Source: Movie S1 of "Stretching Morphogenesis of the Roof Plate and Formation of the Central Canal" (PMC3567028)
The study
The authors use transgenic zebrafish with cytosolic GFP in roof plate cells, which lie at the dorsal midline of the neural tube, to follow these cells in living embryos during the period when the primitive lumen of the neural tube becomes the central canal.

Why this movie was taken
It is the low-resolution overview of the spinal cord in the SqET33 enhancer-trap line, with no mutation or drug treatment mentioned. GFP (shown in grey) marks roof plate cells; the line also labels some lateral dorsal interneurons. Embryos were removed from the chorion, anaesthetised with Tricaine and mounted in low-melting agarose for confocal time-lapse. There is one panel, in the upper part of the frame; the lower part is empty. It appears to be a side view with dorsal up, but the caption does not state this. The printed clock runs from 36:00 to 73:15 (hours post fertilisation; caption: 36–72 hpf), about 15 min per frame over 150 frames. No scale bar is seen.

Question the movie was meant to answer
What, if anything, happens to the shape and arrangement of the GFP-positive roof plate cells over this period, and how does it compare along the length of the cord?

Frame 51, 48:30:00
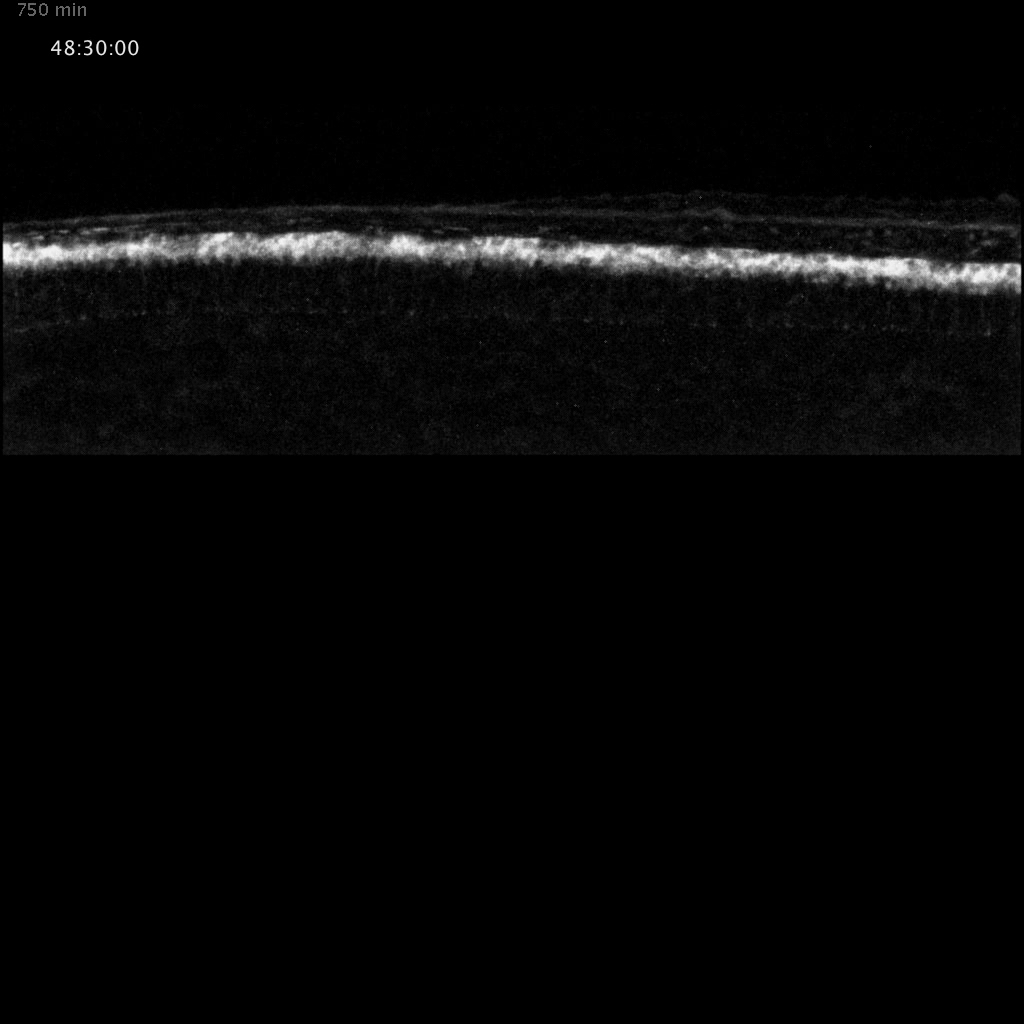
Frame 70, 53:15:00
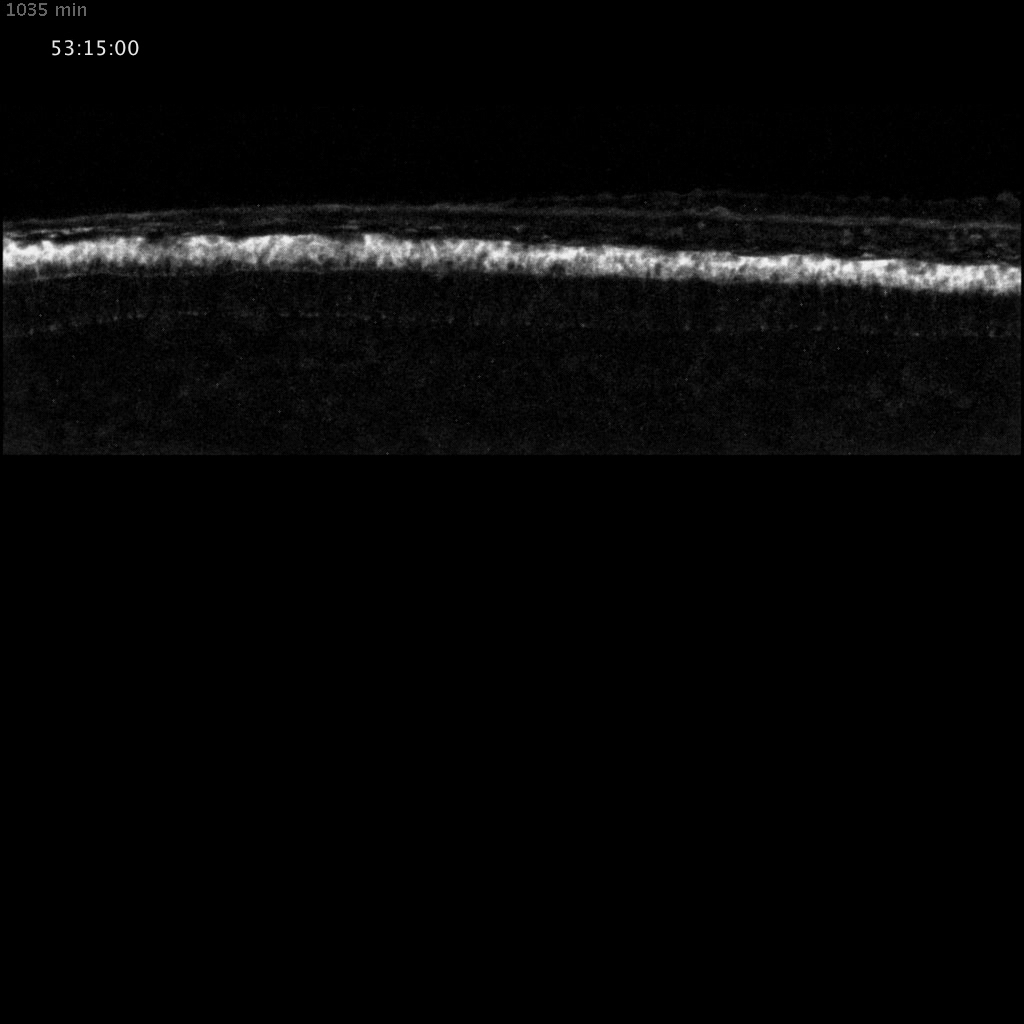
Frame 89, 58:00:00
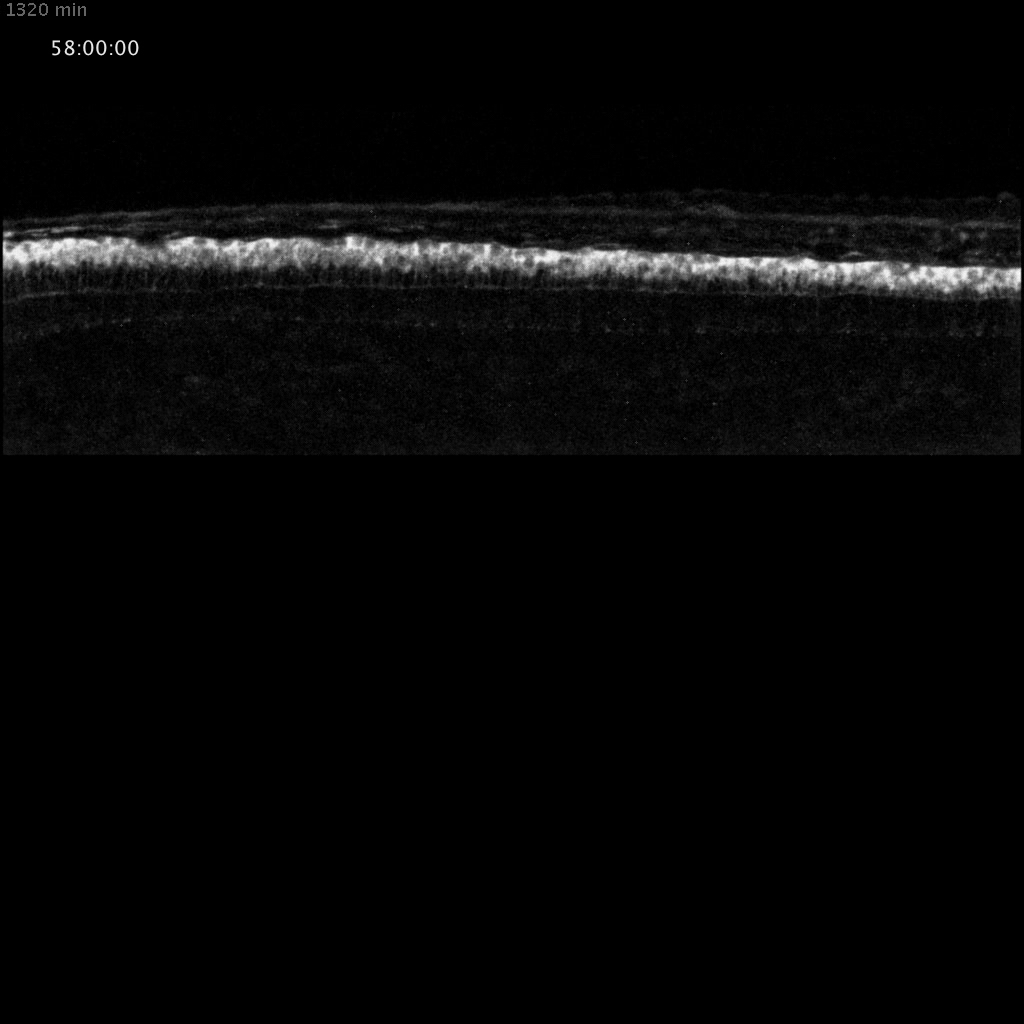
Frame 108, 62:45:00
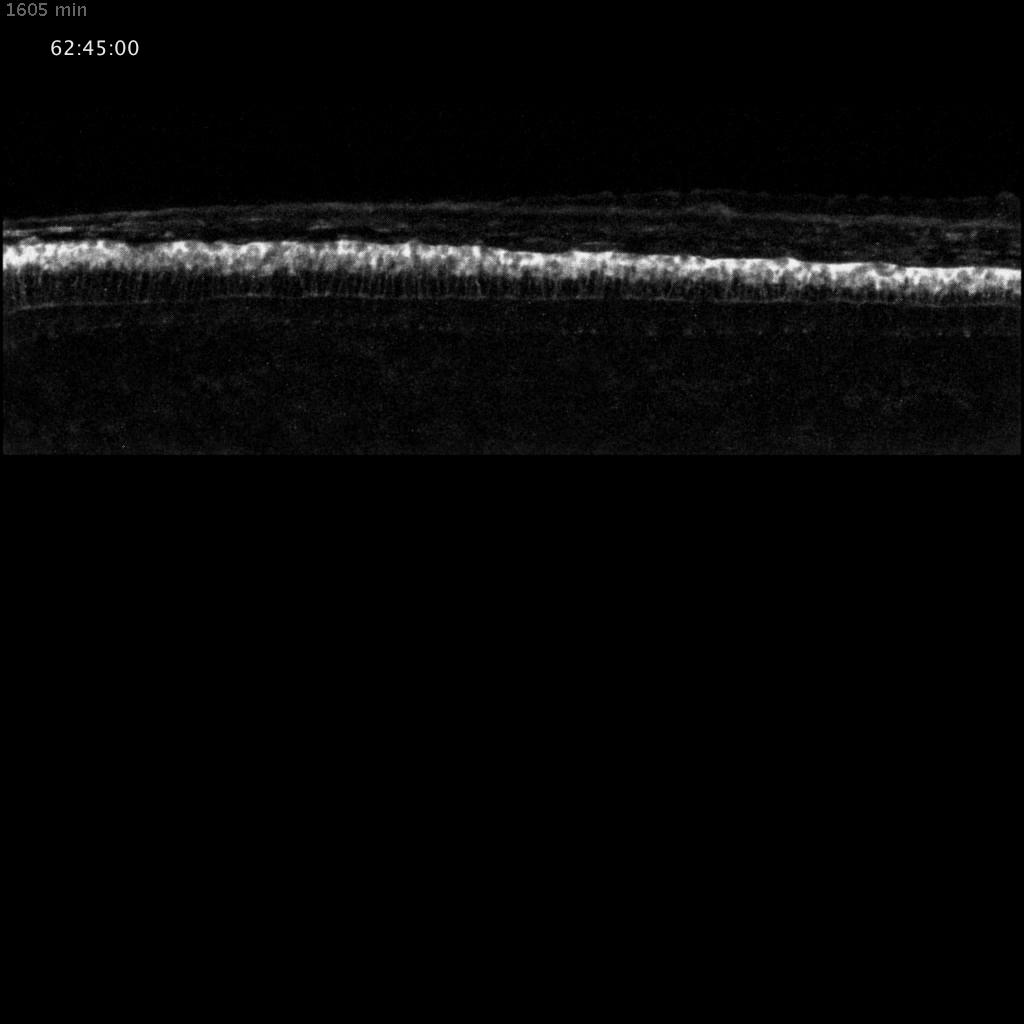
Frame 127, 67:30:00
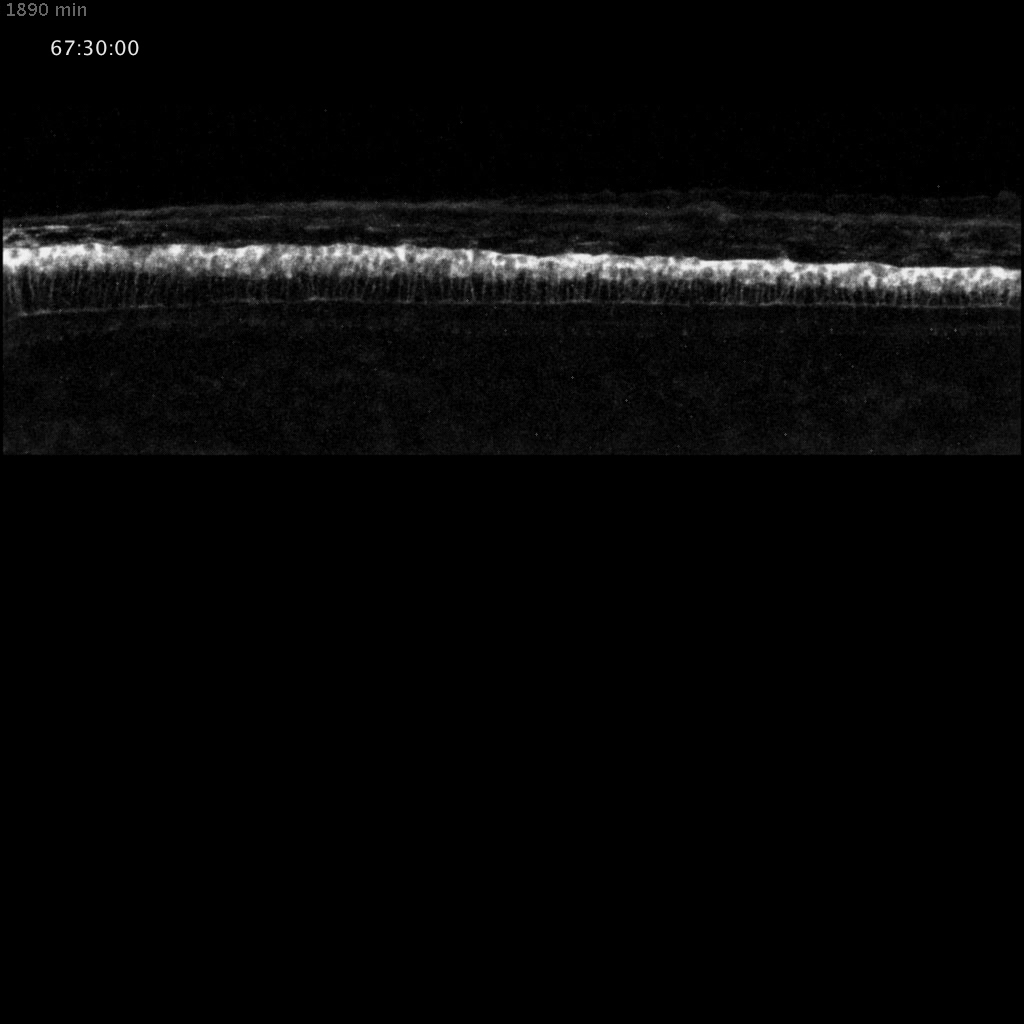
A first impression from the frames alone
The presumed end-feet separate from the cap as one smooth, nearly unbroken line and descend together. Seen: the thin line is already continuous anteriorly when the first short strands appear (51:45-53:15), and it stays almost level between neighbouring threads while the layer lengthens. No process leads or lags visibly. Independent outgrowth should give a ragged front. Inference: the apical ends are mechanically joined and carried by a shared surface, probably the lumen roof, so lengthening may be passive or tissue-driven.

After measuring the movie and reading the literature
Roof plate end-feet sink as one line
As the cavity of one zebrafish spinal cord closes, the inner ends of neighbouring roof plate cells sink together as a smooth line, starting several hours earlier at one end of the view, which fits the authors' proposal that they stay attached to the closing cavity but does not by itself prove it.

First, what could not be tested: no force, junction or cut was imaged, so why the end-feet move together is untested in this movie. What follows is one embryo in Movie S1 and one in Movie S2.

Roof plate cells span from the top of the neural tube to the lumen. Between about 51 and 65 hpf their inner ends move ventrally and the cells become threads. The first reader saw the ends form one smooth line and inferred that they are joined and carried.

The line is real. It splits from the cap's lower border, threads end on it, and it is separate from a fainter dotted line below. In independent columns about one thread apart, 152 of 164 lay within 3 px of the local line at frame 84, 162 at frame 127 and 164 at frame 150, during a descent of 22-37 px. Planted independent shifts of 1-4 px were detected, as were 8 of 10 planted leaders.

Several measurements go against the wording. Bumps of about 1 px persist for 4-6 frames and span only one or two columns, so small leads and lags do exist. The line is not released everywhere at once: a separate ridge appears at 53.25 hpf at the left and 59.75 at the right. The lag is only 3 h when each segment is scaled to its own final length, and one threshold showed no gradient. Before frame 70 only the left part is resolvable. In Movie S2 the border is continuous but a patch several cells wide lags as an arch, 143 px tall against 154-180 px beside it.

Smooth neighbours with slow variation over distance fit a flexible shared surface. The paper's stills agree: processes end on apical markers, the line breaks into smooth pieces with slanted edges after Zic6 or Rock loss, and extension fails in pard6gb and mib mutants. But gaps occur in only 17-31% of morphants, a lone long process stands beside one gap, and a shared growth programme could look alike. Mouse and chick work gives these end-feet a more active role.

The explanation is the source paper's own, and the smooth line is in its Figures 2, 5K and 7A. The nearest other paper describes the same extension in zebrafish sections. What is left is a measurement of smoothness, a lag along the cord that may be the ordinary head-to-tail gradient, and one local arch.

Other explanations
1) Growth on a shared clock along the existing lumen roof: about 25% as main driver. For: it would also look smooth; the lone long process in Fig 6B; Rock could act in the cells. Against: slanted gap edges and markers that descend without end-feet; no extension when lumen closure fails.
2) End-feet actively drive the lumen roof down, as in mouse/chick ratcheting (PMC7108746): about 15%. Against: in zebrafish gaps the lumen markers lie ventrally without end-feet.
3) A separate labelled axon: about 3%. For: labelled neurons with axons lie below the border in S2. Against: the line splits from the cap border, threads end on it, and it bends up with the end-feet under Rock inhibition.
4) Projection, blur or compression as the whole cause of smoothness: about 5%. Against: planted shifts of 1-2 px were detected; S2 at higher magnification is continuous. Scatter below about 1 px cannot be judged.

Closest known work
PMC3567028 (source, opened): same movie and same explanation. Left over: only the measured smoothness, the onset lag and the S2 arch.
PMC5717339 (passages read), nearest other: zebrafish roof plate starts to extend at 52 hpf and stretches until 72 hpf with 'dorsal-to-ventral zipping'; fixed transverse sections, so no front along the cord.
PMC7108746 (passages read): mouse/chick roof plate-derived glial end-feet with tight adhesion complexes 'ratchet down'; more active role, slices.
PMC8395932 (passages read): review, tips keep contact with the shrinking lumen.
PMC6956438 (passages read): mouse dorsal collapse; no live line.

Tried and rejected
First ridge finder and time-only tracker: the tracker failed in 21 of 125 columns and inflated roughness; its roughness values are not used, its good columns are used for descent and onset. A check crashed before f127; only printed lines for f64-70 are used. S2 at f39: tracker jumped to a neuron, not used. Onset with cap threshold 100 failed to give an ordered lag, reported as against. Bump persistence, not run before, was run in a check and counted partly against the strongest wording. Movie S1 has no scale bar, so values stay in pixels. Literature searches returned no tracked end-foot front in zebrafish.

